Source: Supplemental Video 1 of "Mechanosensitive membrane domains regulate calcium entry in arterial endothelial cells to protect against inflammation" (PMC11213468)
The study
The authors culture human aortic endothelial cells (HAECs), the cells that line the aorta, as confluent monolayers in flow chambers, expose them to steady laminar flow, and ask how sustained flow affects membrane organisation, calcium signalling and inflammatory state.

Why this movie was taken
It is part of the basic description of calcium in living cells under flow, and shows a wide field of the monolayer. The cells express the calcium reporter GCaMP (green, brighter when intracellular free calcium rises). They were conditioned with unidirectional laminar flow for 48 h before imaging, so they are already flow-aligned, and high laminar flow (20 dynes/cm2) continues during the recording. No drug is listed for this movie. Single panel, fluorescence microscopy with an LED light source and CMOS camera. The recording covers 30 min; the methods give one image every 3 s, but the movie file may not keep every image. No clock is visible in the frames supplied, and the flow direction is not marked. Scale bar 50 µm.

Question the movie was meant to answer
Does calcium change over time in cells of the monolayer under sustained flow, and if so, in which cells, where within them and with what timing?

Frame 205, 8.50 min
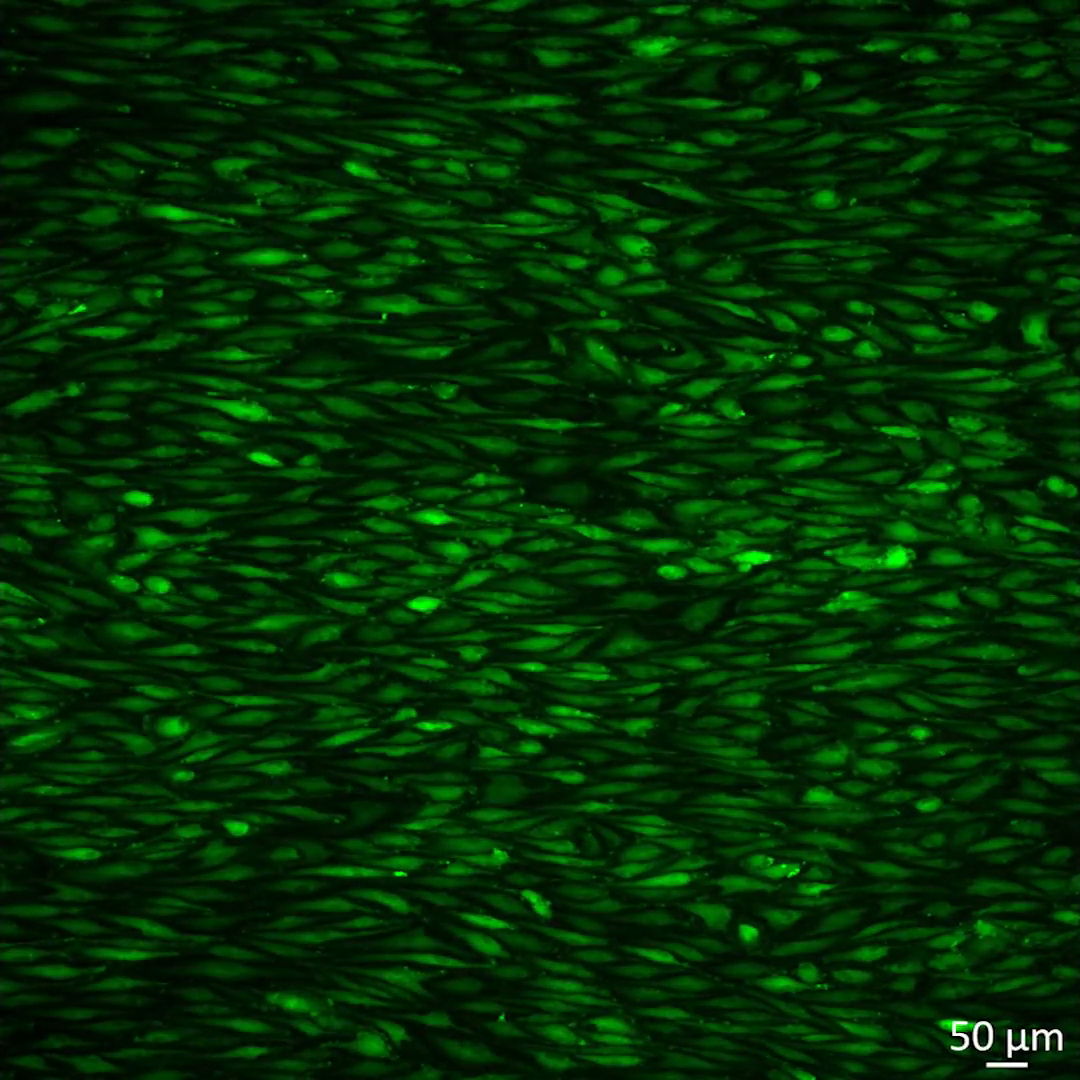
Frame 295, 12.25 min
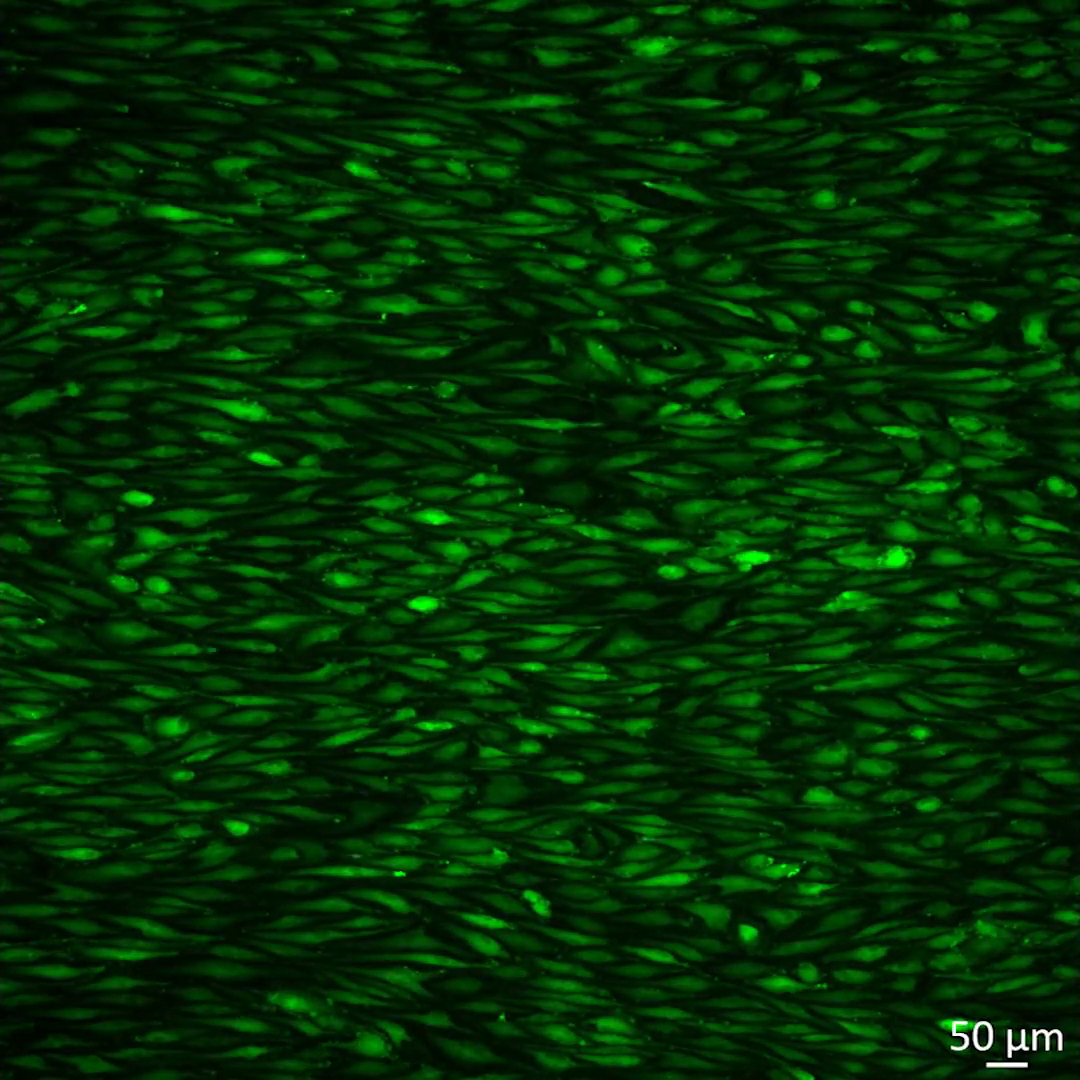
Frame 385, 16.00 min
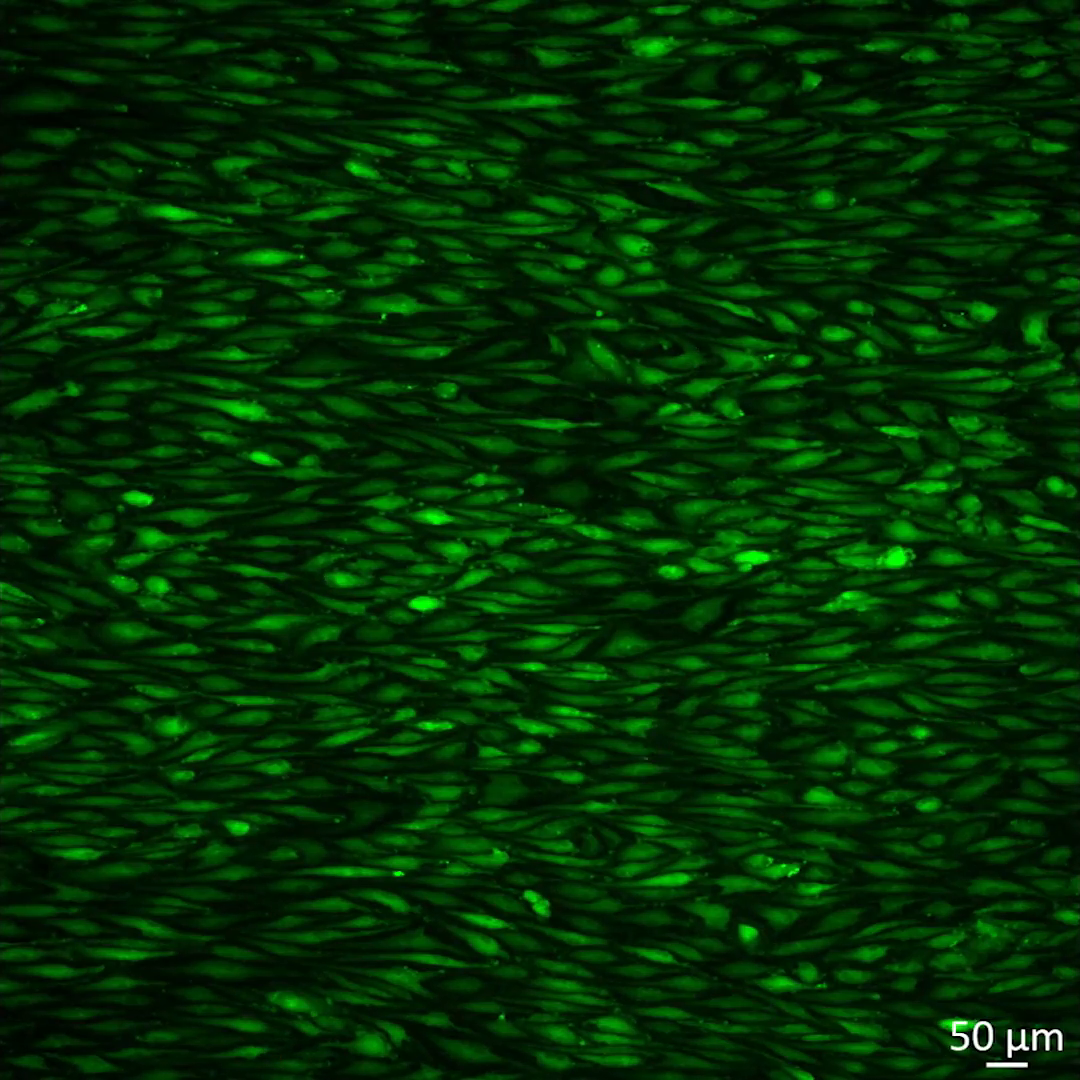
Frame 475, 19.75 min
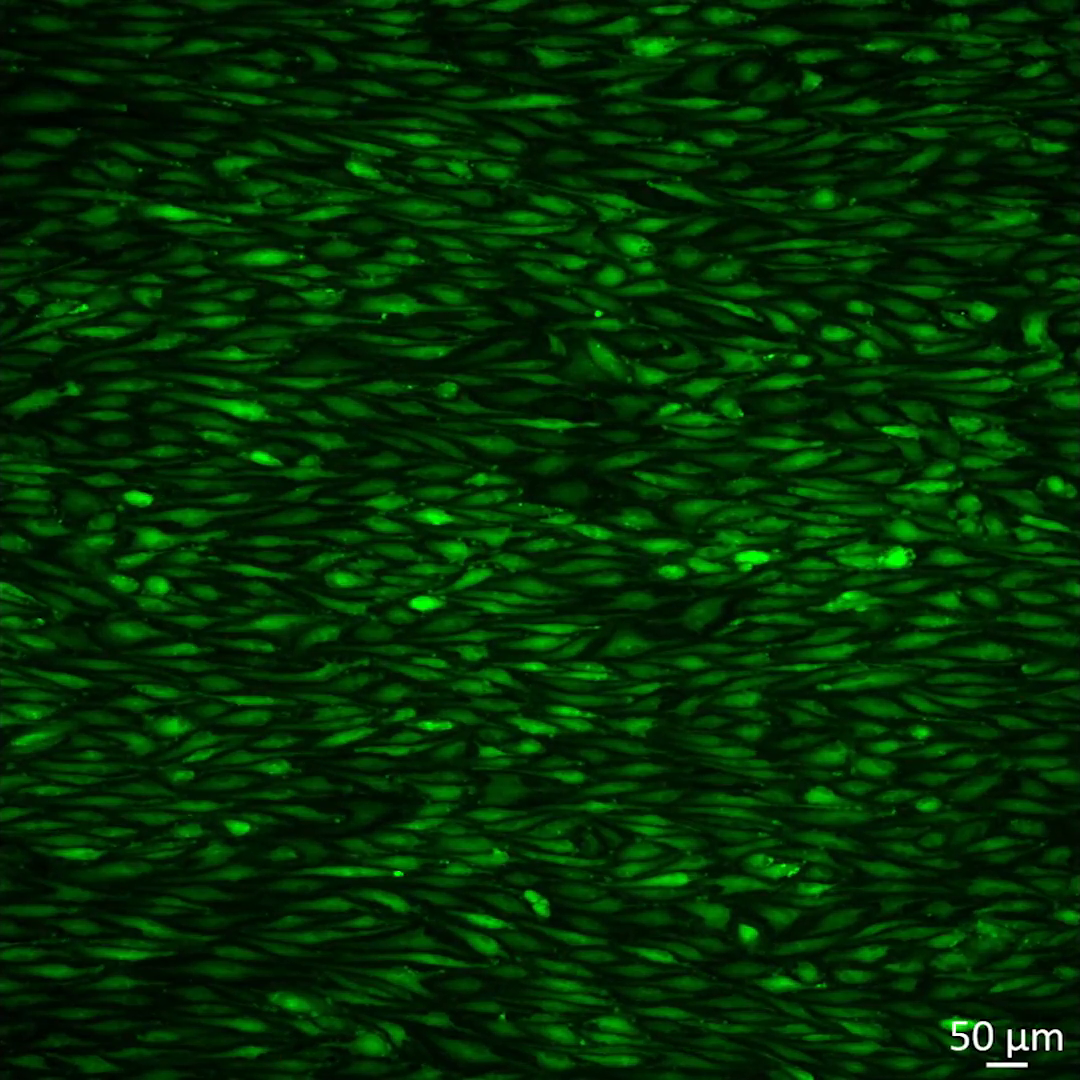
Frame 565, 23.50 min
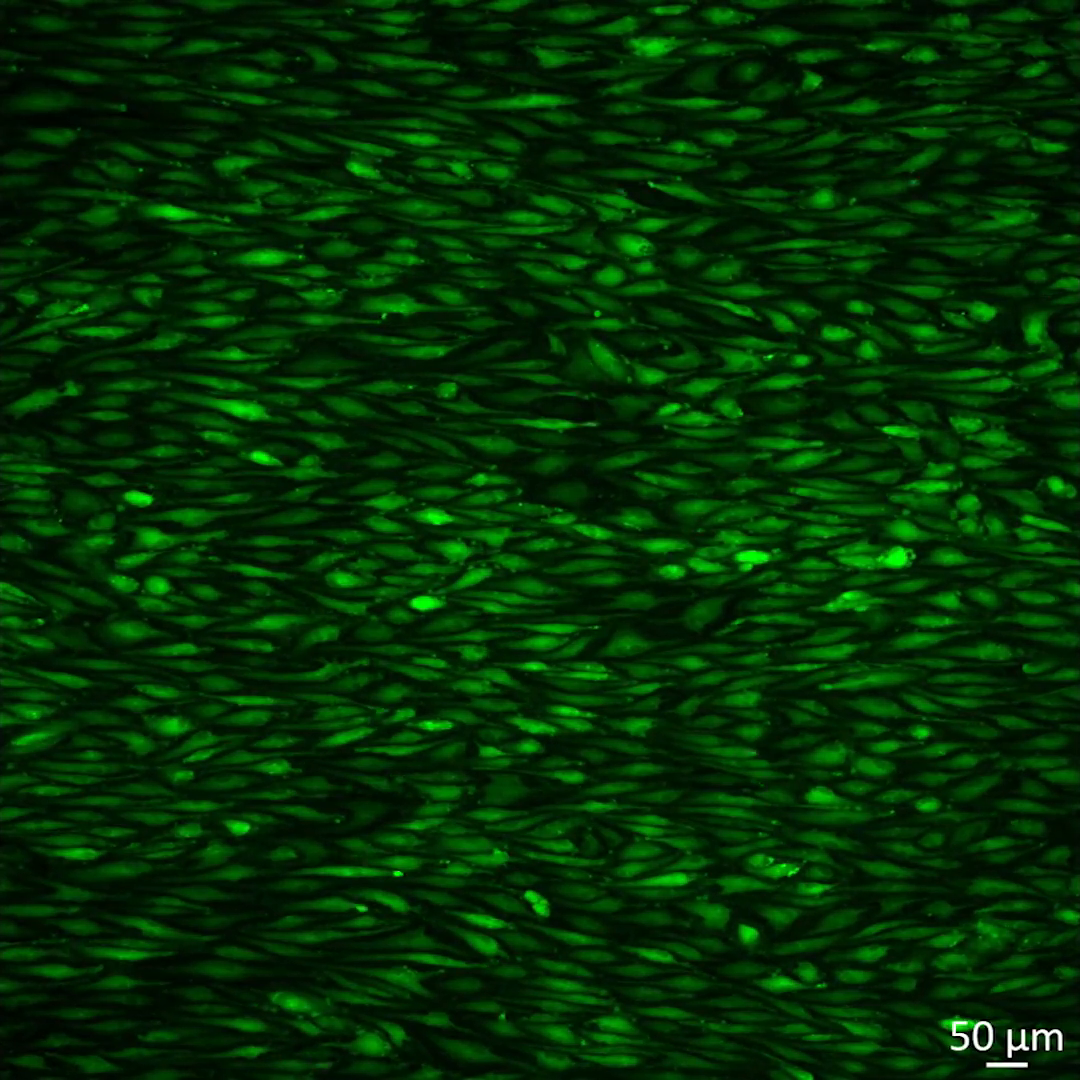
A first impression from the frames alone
A silent cell end enters a run of about one calcium signal per minute. Seen (notes): no signal for the first ten minutes, then 10.50, 11.50, 12.25, 13.25, 14.50 and 15.50 min and on, 15 signals by 24.50 min from one unmoved place. Shear is constant, so the switch is not an obvious response to changing force. Inference: a local channel or store site moves between a quiet and an active state, with channel recovery or ER refilling setting the gaps. A slow local cue is also possible, such as ATP from a neighbour or slight movement of an overlapping tip. Sampling every 15 s limits any claim of rhythm.

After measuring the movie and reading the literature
A quiet cell tip starts repeating calcium flashes
One end of one flow-aligned artery-lining cell stayed nearly quiet for ten minutes and then flashed with calcium about once a minute, but 4 of 54 active sites in the same sheet also started late, and the tip was slowly pulling back rather than standing still.

What could not be tested comes first. No inhibitor was used, the file shows one new picture per 15 s, and the retraction of quiet ends was not measured. Cause, rhythm and any link to movement therefore stay open.

The site is real. At the left tip of a bright, flow-aligned cell beside a very dark one, local GCaMP flashes appear at 10.5, 11.5, 12.25, 13.25, 14.5 and 15.5 min and onward, 15 above a moderate threshold. They are confined to the tip, with dF/F up to 0.67.

Three parts of the description need changing. The tip was not silent before: weak flashes occurred near 1 and 9.6 min. The run did not end at 24.5 min; smaller flashes followed at 27.1, 28.3 and 29.3. And the place moved: the tip withdrew about 12 um while the other end advanced, with negligible field drift along that axis. Withdrawal had begun before the run at similar speed, so it is not an obvious trigger.

The field's event rate is flat, so neither a global trigger nor a gain in sensitivity explains the start. Is the start unusual? In this movie 4 of 54 other active sites first fire after 8 min. Among the 17 busiest, 4 have a gap of 9 min or more, against 0.74 expected at constant rate; at other thresholds the test runs from p=0.04 to 0.13. Over all 54 sites there is no excess of long gaps (11 seen, 13.4 expected). In the HUVEC movie 1 of 38 sites starts late, against 1.49 expected, so it supplies an example but no excess. In the cholesterol-depleted movie the one frequent site starts at 20 min, when the TRPV4 agonist was added. Two discrete states are not shown.

By eye, most clear active sites lie at right cell ends, which suggests that this tip is an upstream one; an automatic measure is weaker, 34 right against 24 left of 67. The paper also counts upstream activity. In 15 of 19 tracked sites the active spot shifted towards its cell body, but 16 of these 19 bodies moved less than 1 px, so a migrating rear is not a general account.

The paper shows such trains with uneven amplitude, needing flow, external calcium and TRPV4, and scores them over the whole recording. Modelling shows that channel noise alone can give bursts. The reader's channel-recovery or ER-refilling cause is untested. My reading is ordinary local variation of a known flow-sustained signal. Imaging every second for over an hour, with tip tracking at active and quiet ends, would decide.

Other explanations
1. Random bursts from channel noise with no slow change of state (about 20%). FOR: a stochastic model of calcium-release channels gives bursts of random length without dynamic feedback (PMC2917103); no excess of long gaps over all sites or in Video 9. AGAINST: given this site's own fairly regular gaps, a 9.5-min gap occurred in none of 20,000 renewal draws; that test drops the longest gap and is biased towards significance, and 22 of 54 sites pass it at p<0.001, so it does not single this site out.
2. Mechanics or rear retraction of the tip (about 10%). FOR: the tip retracts while firing; in 15 of 19 tracked sites the spot shifts towards its own cell body (one-sided sign test about 0.01, my calculation). AGAINST: tip speed is similar before (0.24-0.32 px/min) and after onset (0.35-0.39); body shift is under 1 px in 16 of those 19 cells, so most are not translocating; ends were assigned by eye, ambiguous sites were left out, and quiet ends were not measured.
3. ATP or another neighbour cue (about 5%). A site 31 px away has 7 events, 4 on or beside ours (12.25, 16.75, 18.25, 23.5), but it also fires at 3.25, 5.0 and 7.5 min while ours is quiet.
4. Sampling, compression or flow artefact (about 5%). 15-s sampling and codec smoothing could hide weak or short signals, but another site is caught firing from the start (780,233: 27 events).
The reader's channel recovery or ER refilling as the cause of the gaps cannot be tested: no SERCA, IP3-receptor or apyrase test accompanies this movie.

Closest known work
Nearest opened: PMC11213468 (source, read by keyword and figures): same cells, same localized repeated transients with uneven size; left over is only the onset of a run at constant flow and the moving tip.
PMC2917103 (opened): stochastic channel model with random intervals and bursting without dynamic feedback; compared with astrocytes, not flow-aligned endothelium.
PMC7139994 (opened for keywords, none matched; abstract opening): endothelial TRPV4 and dynamic calcium events in mouse carotid; not read further.
Search openings only, not opened: PMC3765507 (elementary TRPV4 signals); PMC6863396 (caveolae control rear retraction); PMC4421034 (review of local calcium pulses in migrating cells).

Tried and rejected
Global trigger at about 10 min (event rate flat). Keyframe or focus jump (12.5 and 25 min). Stage drift. Start of retraction as trigger (speed similar before and after). Automatic left/right end classifier: 34 right-end, 24 left-end of 67, so the right-end majority is weak by that measure; by eye 15 right, 4 left and the rest of 28 ambiguous or left out. Video 10 maximum-variance trace was probably the printed clock, discarded. A check failed and adds nothing. Not run: retraction of inactive ends as a control; trace of weak events in the original 3-s images, which are not available.

